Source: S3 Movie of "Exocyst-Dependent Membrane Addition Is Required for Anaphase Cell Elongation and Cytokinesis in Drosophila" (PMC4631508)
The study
The authors study mutants, including funnel cakes (fun), that came from a screen on division of Drosophila male germline cells. They film dividing spermatocytes in dissected larval testes and compare mutants with wild type, asking how cell shape, the contractile machinery and membrane traffic behave during division.

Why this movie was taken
It is the fun mutant member of a set of three movies (wild type, onr and fun) of primary spermatocytes filmed from the beginning of anaphase through telophase. The genotype given for fun in this experiment is fun z1010 over the deficiency Df(3R)Exel6145. The cells express Sqh-GFP, the regulatory light chain of non-muscle myosin II fused to GFP, shown in greyscale (brighter means more Sqh-GFP). Single panel; each frame is a maximum projection of 11 optical sections 1 µm apart, one frame per minute. The printed clock (minutes:seconds) runs from about 1 to 39 min. No scale bar is visible in the frames supplied.

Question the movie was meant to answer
Where is myosin II in this dividing mutant cell, and how do its distribution and the cell outline change over time, if at all?

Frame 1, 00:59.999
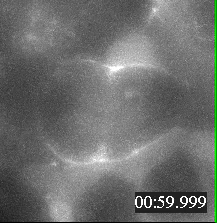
The cell in the centre is a primary spermatocyte, a very large germ cell dividing in meiosis I. In normal anaphase, the spindle midzone and peripheral microtubules activate Rho1 at the equator. Rho kinase then phosphorylates the myosin regulatory light chain (Sqh), and myosin II filaments assemble with actin into a contractile ring. As the ring closes, the cell elongates and must gain surface, so constriction depends on new membrane delivered by vesicle traffic. Fly male germ cells normally stop short of separating, leaving sister cells joined by a ring canal. The movie asks which of these steps the fun mutation affects: myosin recruitment, ring closure or the change in cell shape.

The mutant has already concentrated myosin II at the equator. Sqh-GFP is strongest in two patches on opposite sides of the cell, probably the two edges of a forming ring, and thinner myosin arcs spread from each along the cortex toward the poles. Equatorial recruitment has therefore at least begun without normal fun function. Constriction has hardly started: the cortex dips slightly at the brighter patch but still bows outward at the other, and the cell remains wide between them. The diffuse glow beyond the brighter patch probably belongs to a neighbouring cell.

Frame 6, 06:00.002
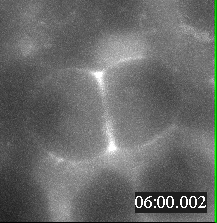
The mutant cell has compacted its equatorial myosin II into a narrow ring, and the ring is pulling the membrane inward. Sqh-GFP spreads inward from both edge patches over the first few minutes, joining as a faint line by about 4 min and a clear band by 6 min. Because this is a projection through depth, the band is probably the ring's face crossing the cell, not a wall of myosin cutting through the cytoplasm. It may strengthen because myosin keeps assembling there or because furrowing brings that face into the imaged volume.

The furrow now dips on both sides, including the one that bowed outward, and the distance between the edges has dropped by about a fifth in 5 min. The ring also tilts as its edges shift in opposite directions. Cortical myosin thins beside the lower edge, perhaps by flowing into the ring or by local disassembly. Thus fun is not blocking ring assembly or early constriction; whether closure continues remains open.

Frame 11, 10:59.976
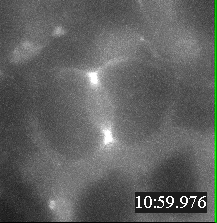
The mutant's myosin II ring is still closing but has lost about half its earlier speed. The distance between its edges falls by only about 12% in 5 min, nearly all of it by 10 min, after a drop of about a fifth in the previous 5 min. Motor activity and furrow ingression therefore still work in fun, but closure is already slowing while myosin is strong at both edges. The daughter halves round up on either side, but the cell shows no clear lengthening.

Sqh-GFP becomes more restricted to the ring as the cortical arcs beside the furrow fade, most clearly on the lower right by 10 min. Myosin may be disassembling there as polar cortex relaxes, or flowing into the ring; bleaching could add to the loss.

The band joining the edges persists through 10 min, then abruptly gives way to a broad haze between two bright patches. The ring has probably not broken: neighbouring structures also sharpen in that minute, pointing to a focus shift that moved the ring's face out of the imaged volume. Whether closure will finish remains open.

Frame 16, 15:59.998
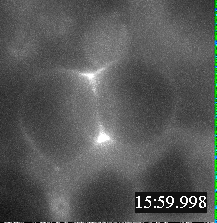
The mutant's ring has nearly stopped closing, although myosin II stays concentrated at the furrow. From 11 to 14 min its edges draw together by only a few percent, slower than before. They then appear very slightly farther apart, but neighbouring structures blur in the same minute, so this probably reflects a focus shift rather than relaxation of the ring.

Sqh-GFP still marks both edges strongly, so loss of myosin is not an obvious cause of the slowdown. Thin tails now reach inward from each edge, probably ring face returning to the imaged volume, which supports an unbroken ring. The daughter halves stay rounded and the cell does not visibly elongate. Possible causes are too little membrane delivery, poor ring–membrane coupling or weakened contractility; Sqh-GFP alone cannot separate these, and five minutes cannot distinguish a pause from failure.

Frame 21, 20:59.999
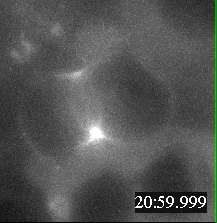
The mutant's furrow remains stalled, and its myosin II is becoming lopsided. The distance between the ring's edges changes by only a few percent over these 5 min, making a prolonged slowdown more likely than a brief pause. The cell still does not clearly lengthen.

Sqh-GFP builds up at the lower edge, where the brightest area grows by about half, while the upper patch dims from about 18 min and changes from a sharp, inward-pointing wedge to a shallow crescent along the cortex. Both edges slide toward the left daughter half, the upper one about twice as far, tilting the division plane further. Myosin may be disassembling at the upper edge, or shifting toward the lower one within the ring. Bleaching cannot explain a gain at one edge beside a loss at the other, but a focus shift near 20 min, when neighbouring structures sharpen, could exaggerate the difference.

The inward tails disappear by 18 to 19 min, leaving only haze between the edges, so my earlier support for an unbroken ring is now weaker. The furrow has not clearly regressed.

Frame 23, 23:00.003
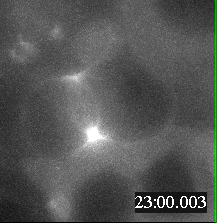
The mutant's ring is still attached at the furrow but gains no ground. The upper edge changes by 22 min from a shallow crescent back toward a wedge pointing into the cell, as if the ring were still pulling there. The distance between the edges, however, ends no smaller than at 20 min, within the few percent by which it has varied throughout the stall. Because the faint polar cortex also blurs, a small focus shift could account for the change in the wedge.

The upper edge regains some Sqh-GFP at 22 min instead of fading steadily, so my suggestion of progressive myosin loss there now looks weaker. The lower edge grows brighter still and remains far stronger, and short myosin arms extend from it along the cortex of both daughter halves, as expected where the two membranes meet at a furrow. Only haze joins the edges, so ring continuity remains unproven. Growing myosin with no further ingression fits a limit on membrane supply or ring–membrane coupling, but weak contractility remains possible.

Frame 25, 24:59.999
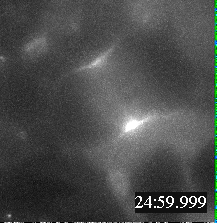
The mutant's furrow has become wider and shallower, which may be the start of regression, but the whole tissue moved in the same interval. Neighbouring cells shift along with the dividing cell, and by unequal amounts, so the sample was probably sheared or rotated. The long, segmented myosin bar at 24 min is best explained by movement between optical sections, not by a burst of recruitment.

Once the structures sharpen at 25 min, the ring's edges lie about a fifth farther apart than at 23 min. The upper wedge has flattened into a crescent, and the lower patch is drawn out along the cortex toward the right daughter half, with little notch left. A stalled ring that cannot hold its furrow could slip back like this, though stretching or a new viewing angle could also do it. Sqh-GFP remains concentrated at both sites, still strongest at the lower one, so any loss of ingression has occurred without myosin leaving the equator. Only continued widening in a steadier sample would establish regression.

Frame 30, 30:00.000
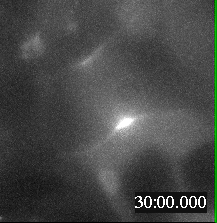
The mutant's ring stays stalled at its wider diameter, neither resuming closure nor clearly regressing. The distance between its edges at 30 min matches that at 25 min, after a dip of a few percent at 26 min. The continued widening that would have established regression has not appeared, so the jump at 24 to 25 min now looks more like tissue movement or a changed view.

Myosin II becomes still more lopsided. The upper edge briefly points inward at 26 min, blurs and loses its wedge by 28 min and is dimmest at 29 min. At 30 min it is a thin, nearly straight streak, slightly brighter again but weaker than at 25 min. Neighbouring cells stay equally sharp throughout, so a general focus shift does not explain the fading; local myosin loss is likely, though that edge could be tilting on its own. The lower edge stays intense and compact, shrinking only a little, with a faint myosin arm along the left daughter half's cortex and a shallow notch. Uneven myosin would pull unevenly, but this fading follows the stall, so it is more likely a consequence than the original cause.

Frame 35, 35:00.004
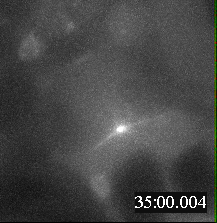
The mutant's furrow is slowly widening while it loses myosin II, so partial regression now looks likely. The distance between its edges grows by roughly a tenth over these 5 min, spread over several minutes rather than in one jump, while the spacing of neighbouring structures on either side changes by only 1 to 2%. Tissue stretch therefore explains little of it, although a slow change in viewing angle could contribute.

The upper edge's Sqh-GFP spreads into a diffuse patch by 31 min and is nearly gone at 32 min, leaving only a faint line along the cortex through 35 min. Neighbouring cells stay equally sharp, so the whole field has not lost focus, and bleaching would not be so abrupt or one-sided. The tissue does drift during this time, however, so that edge may have tilted out of the imaged volume as well as losing myosin.

Sqh-GFP at the lower edge shrinks more gradually from an elongated patch to a small spot, still bright, with thin myosin arms along both daughter halves and a shallow notch. Compaction could contribute, but the shrinking patch fits net myosin loss there too. Because this loss comes long after closure stalled, it does not explain the original failure.

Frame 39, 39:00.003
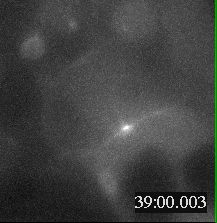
The mutant ends the movie without closing its ring, its remaining myosin II held mainly in one small spot. The distance between the two furrow edges changes by only 1 or 2% over these 4 min, so the furrow holds the wider opening it had reached and does not resume ingression.

Sqh-GFP at the upper edge returns at 36 to 37 min as a thin, nearly straight streak along the cortex, then fades again. The tissue shifts back in the same minutes, so part of this edge's earlier disappearance was probably movement out of the imaged volume. The streak shows no inward wedge, as expected where the furrow has flattened. The lower spot shrinks further but stays bright, with a shallow notch and myosin arms that come and go; neighbouring signal falls much less, so bleaching is not the main cause.

Overall, fun permits myosin recruitment and early constriction, but ingression stalls while myosin is still strong, and the furrow then partly reopens as myosin declines. The poles are too faint late on to judge final cell length. That order fits a problem in membrane addition or ring–membrane coupling, though Sqh-GFP alone cannot exclude weak contractility.

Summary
A dividing spermatocyte builds a myosin II–actin ring at its equator, and the ring draws the membrane inward while membrane traffic supplies new surface. This fun mutant already has Sqh-GFP in two equatorial patches at 1 min. By 6 min it has compacted this myosin into a band spanning the cell. Closure then slows by about half, and by 10 to 11 min the distance between the furrow edges has fallen by about a third. Ingression stalls there until 23 min, while myosin weakens at the upper edge from about 18 min and builds up at the lower one. The tissue shifts at 24–25 min, and the furrow is wider afterwards. The upper edge then loses most of its myosin, the lower patch shrinks to a spot by 39 min, and the furrow slowly widens by about another tenth, mostly between 30 and 35 min. Neighbouring structures hardly change their spacing then, so partial regression is likely.

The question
The movie answers this largely. Myosin II sits at the equator throughout: two cortical patches with flanking arcs at 1 min, a band across the cell at 6 min, compact edge foci at 11 min, unequal edges at 23 and 30 min, and essentially one small spot at 39 min. The outline furrows on both sides by 11 min, stalls until about 23 min, then becomes wider and shallower; division does not finish. In the companion wild-type movie the myosin span keeps shrinking, losing about 70% by 17 min, and persists as a compact bar. In the companion fun membrane movie another cell lengthens modestly, forms a shallow waist and then rounds up again, which supports regression. Ring continuity after about 18 min is unresolved. The pole outline can be followed only up to about 23 min, with no clear lengthening, and the jump at 24–25 min cannot be split between regression and tissue movement. One cell per genotype cannot show how typical this is.

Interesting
1. Ingression stalls about 15 min before the main myosin loss. The ring may lack membrane supply or firm attachment, or its myosin may be present but weak. Other membrane-traffic mutants offer both patterns: Rab1 mutants form rings that do not fully constrict (PMC5303273), and COPII-depleted spermatocytes release the ring from the membrane and regress (PMC11050551). I am confident of the order, not the cause. Laser-cutting the ring would test tension; imaging a membrane marker and anillin or septins with Sqh-GFP would test supply and coupling.

2. The two furrow edges diverge, with the upper weakening from about 18 min while the lower gains myosin until 23 min and persists to 39 min. The companion onr cell also keeps most of its myosin at one end, and a Sar1-depleted (COPII) cell lost myosin light chain on one side before its furrow regressed (PMC11050551), so one-sided loss may be a common way for such rings to fail. I am fairly sure of the asymmetry, less sure of its size, because the upper edge moves in and out of the imaged volume. Deeper stacks with a Rho1 activity sensor would help.

3. The ring tilts by roughly 20 degrees by 11 min, before the large tissue shift. The spindle may rotate, or the daughter halves may slide past each other; tissue drift may contribute. I am moderately sure. Imaging tubulin with myosin in mutant and wild type would show whether spindle and ring turn together.

